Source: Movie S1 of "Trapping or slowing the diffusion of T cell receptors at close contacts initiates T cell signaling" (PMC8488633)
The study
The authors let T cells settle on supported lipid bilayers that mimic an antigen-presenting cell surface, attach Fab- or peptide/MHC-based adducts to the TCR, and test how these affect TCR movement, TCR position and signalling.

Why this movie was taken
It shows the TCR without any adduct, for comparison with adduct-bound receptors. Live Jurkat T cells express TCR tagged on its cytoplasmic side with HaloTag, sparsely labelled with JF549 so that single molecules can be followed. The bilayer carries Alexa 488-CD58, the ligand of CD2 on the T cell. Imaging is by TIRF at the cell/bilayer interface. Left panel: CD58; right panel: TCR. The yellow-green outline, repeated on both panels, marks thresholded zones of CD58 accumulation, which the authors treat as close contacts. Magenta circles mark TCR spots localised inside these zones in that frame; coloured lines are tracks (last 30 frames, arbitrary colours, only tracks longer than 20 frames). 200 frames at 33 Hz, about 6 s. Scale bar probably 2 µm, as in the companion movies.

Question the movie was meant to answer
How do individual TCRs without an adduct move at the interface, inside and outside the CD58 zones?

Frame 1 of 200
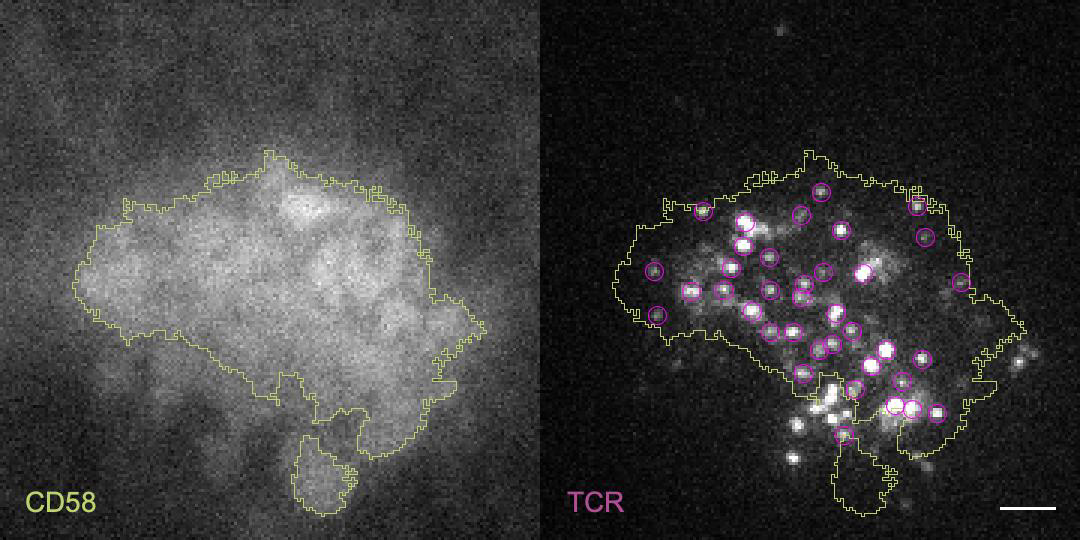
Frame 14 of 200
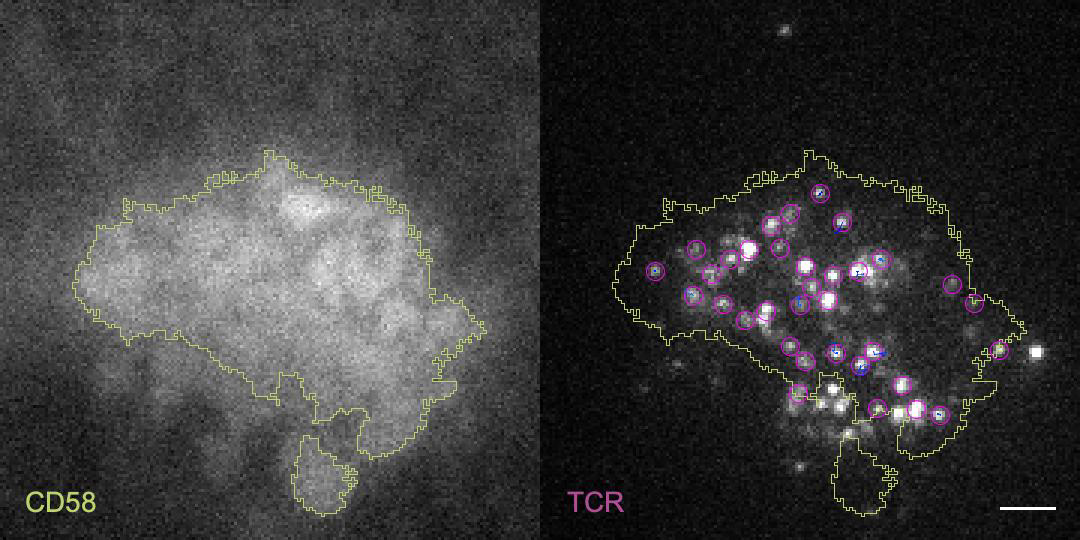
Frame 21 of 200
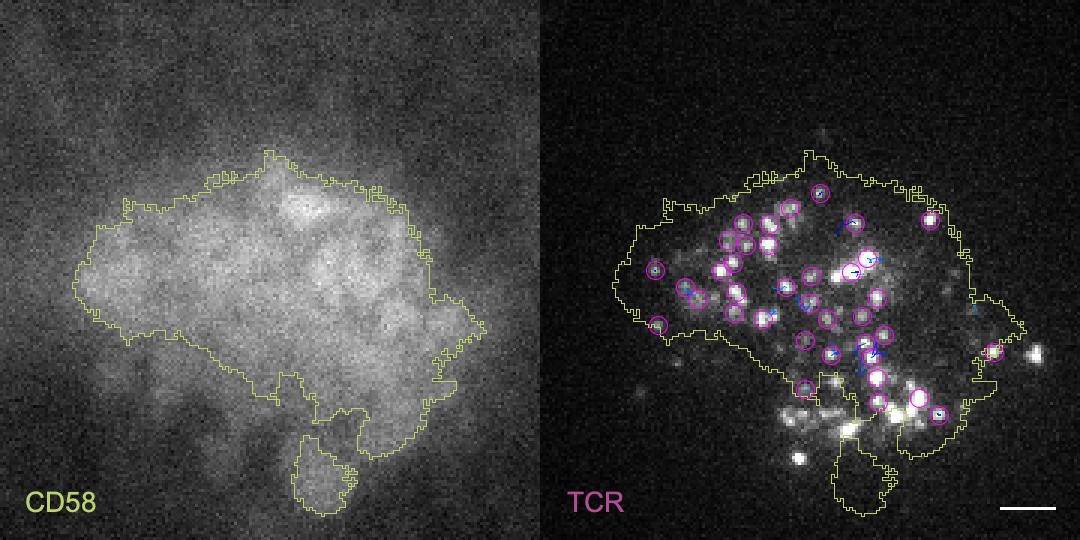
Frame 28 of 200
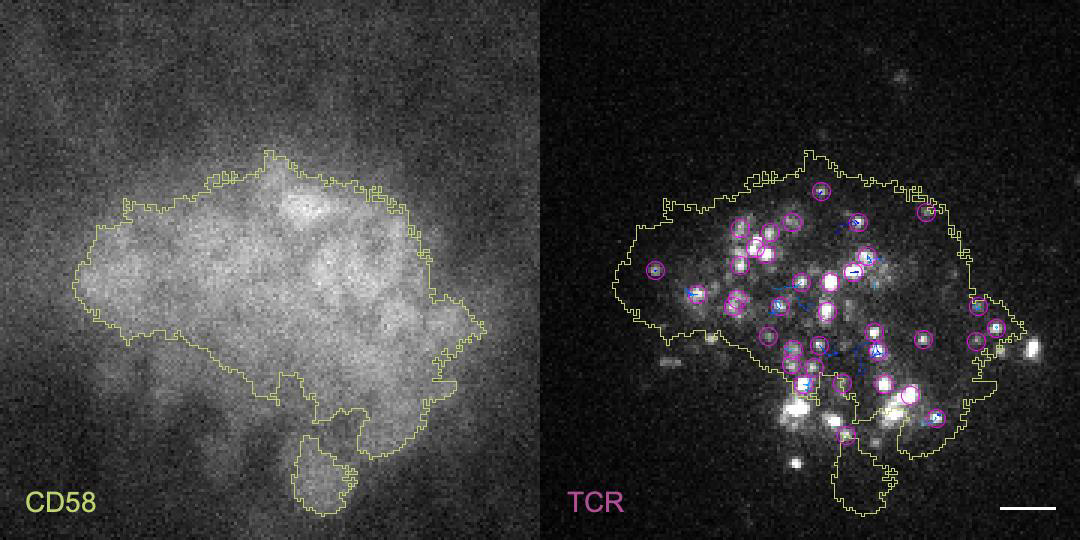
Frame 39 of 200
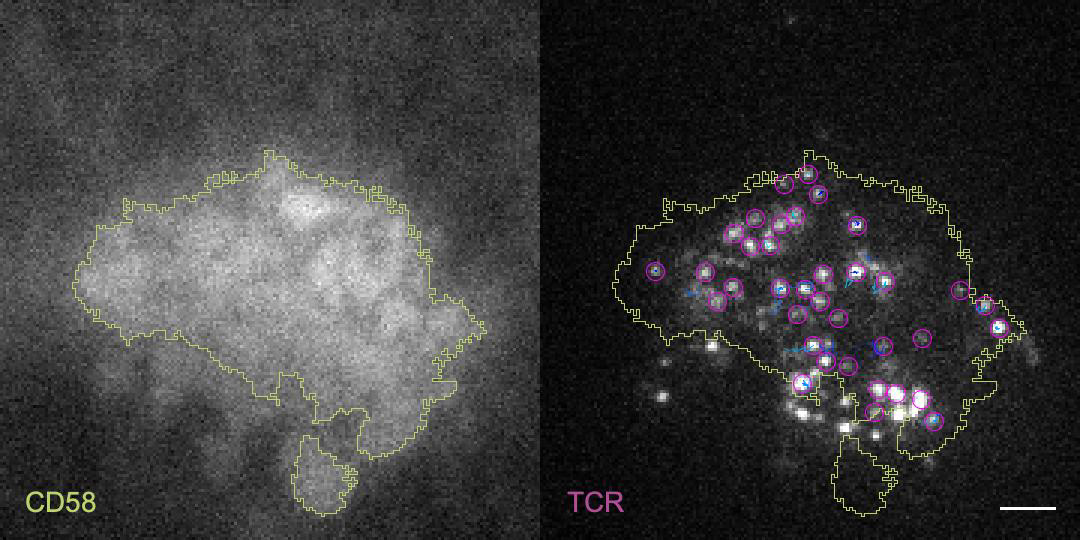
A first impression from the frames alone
The satellite contact stays almost empty of TCR beside one of the densest TCR pools. Seen: the satellite's CD58 enrichment passes the same threshold as the main zone. TCRs appear only at its edges (for example frames 1, 141-148, 159-166 and 178-188), and its core is essentially empty in the sampled frames. The notch pool, outside the CD58 outline, stays bright within about a micrometre or two. The notes treated edge spots as evidence of access and did not discuss the empty core. Inference: CD58 accumulation alone does not predict TCR occupancy. The satellite may be a younger or separate protrusion contact, its membrane may connect poorly to the TCR-rich membrane, or it may lack the underlying vesicle supply. Its small area means a low expected count, so chance matters.

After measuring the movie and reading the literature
One side contact has a receptor-free core
In one T cell, the core of a small adhesion patch beside the main contact showed no detectable T cell receptors for six seconds; receptors were also scarce along its lower sides for most of that time but not above its top edge, so uneven supply is the likelier cause and a barrier at the edge is not ruled out.

Tests that could decide the cause could not be run: there is one satellite in one cell, no membrane dye, a CD58 panel that is a single still, and no clean comparison in the 4 other movies opened.

What is seen. A small CD58 patch, detached below the main contact, held no detectable TCR in its 1.73 µm² core for 200 frames. The same shape at 530 overlapping main-zone positions (about 24 independent patches) was never empty: minimum 4 localisations, median about 200. Synthetic spots of ordinary brightness placed there were recovered, dim ones often not. The few in-mask spots hug the rim and, apart from the authors' circle in frame 1, almost all come after frame 139. The first reader's observation is confirmed.

What it means is less clear. The notch pool is steep, falling from about 1.1 to 0.09 localisations/frame/µm² within about a micrometre down the cell. Along the satellite's lower sides only 4 localisations occurred within 1 µm before frame 141, after removing burned-in outline. There, hardly any receptors were present to be kept out. The top side counts against a pure supply explanation: including it, 240 localisations lay within 1 µm in the same frames and only 1 inside. Flanking patches also exceeded the core about tenfold. Late in the movie two main spots reached the rim and did not go deep; free diffusion at the published rate would give this with a joint probability of about 0.1, a rough figure that ignores arrivals from the notch.

The satellite is not the only TCR-poor CD58 area. The main zone's left lobe has about a fifth of the mean TCR density, and CD58 level and TCR density are nearly unrelated across the main zone. The narrow inference, that CD58 accumulation does not predict occupancy by unliganded TCR, is supported in this cell only. The proposed causes are untested. I favour uneven supply (about 55%) over an edge barrier (25%) or a poorly connected protrusion (15%).

Other movies. S3 shows engineered exclusion with TCRs all round the rim. In S6, 31 of 36 CD58 islands over ten time points of one UFab-labelled cell reach the cell's median TCR, which speaks against emptiness as a rule.

The nearest print is the source paper's own Fig. 1C, where several CD58 contacts carry no circled TCR in one sparse frame, without comment. A later paper reports TCR colocalising with CD58. What is left as new is a six-second count for one satellite: real, modest, and in need of many TCR-HaloTag satellites.

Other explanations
1. Barrier or poor entry at the satellite edge (about 25%). For: the fall in density across the edge, above all at the top; late rim spots moved about 0.9 µm along the edge with little inward travel (left signed distance -0.20 ± 0.18 µm). Against: about two late molecules only; TCRs enter CD58 zones freely elsewhere in this cell, and the pixels in the top 3% of CD58 have 0.78 localisations/frame/µm². That is not uniform: a box over the bright top CD58 patch has only 0.24 (both). In S3, with engineered exclusion, TCRs crowd the whole rim.

2. Separate protrusion, younger contact, another cell or debris with poor membrane continuity (about 15%). CD58 in the gap is raised (about 90-110). No membrane dye or CD58 time course, so untested. It would also explain the top side.

3. Detection failure (about 5%): weak excitation, fast blur or dim spots. Bright rim spots (LoG about 118) argue against weak excitation; dim spots are not excluded.

4. Missing vesicle supply: untested, a possible cause of the favoured explanation.

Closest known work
Nearest opened: PMC8488633 (source). Fig. 1C shows CD58 contacts without circled TCRs in a still. Left as new: a 200-frame count for one satellite, with its surroundings.

PMC10036606 (opened by passages): TCR colocalises with CD58 accumulation; opposite direction at population level. No per-contact occupancy in the passages read.

PMC5821895 (opened by passages): TCR/CD45 separation in early contacts and a simulated zone free of both; coated glass, nanoscale, no CD58 satellites.

PMC11969063, PMC6628812: search hits only, not opened.

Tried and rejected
Local CD58 brightness as the cause: no anticorrelation in the main zone. A dense rim (0.61/frame/µm² just outside) was mostly burned-in outline residue and fell to 0.125 after temporal-median subtraction; the right-rim trace of a check was partly the same. First core too small (0.36 µm²), replaced. Convex-hull mask too large (6.25 µm², includes outside ground; it held 34 localisations in its interior, which I attribute to that ground), set aside. S4 satellite segmentation failed. My first draft called the surroundings empty; that holds only for the lower sides, and is corrected here.

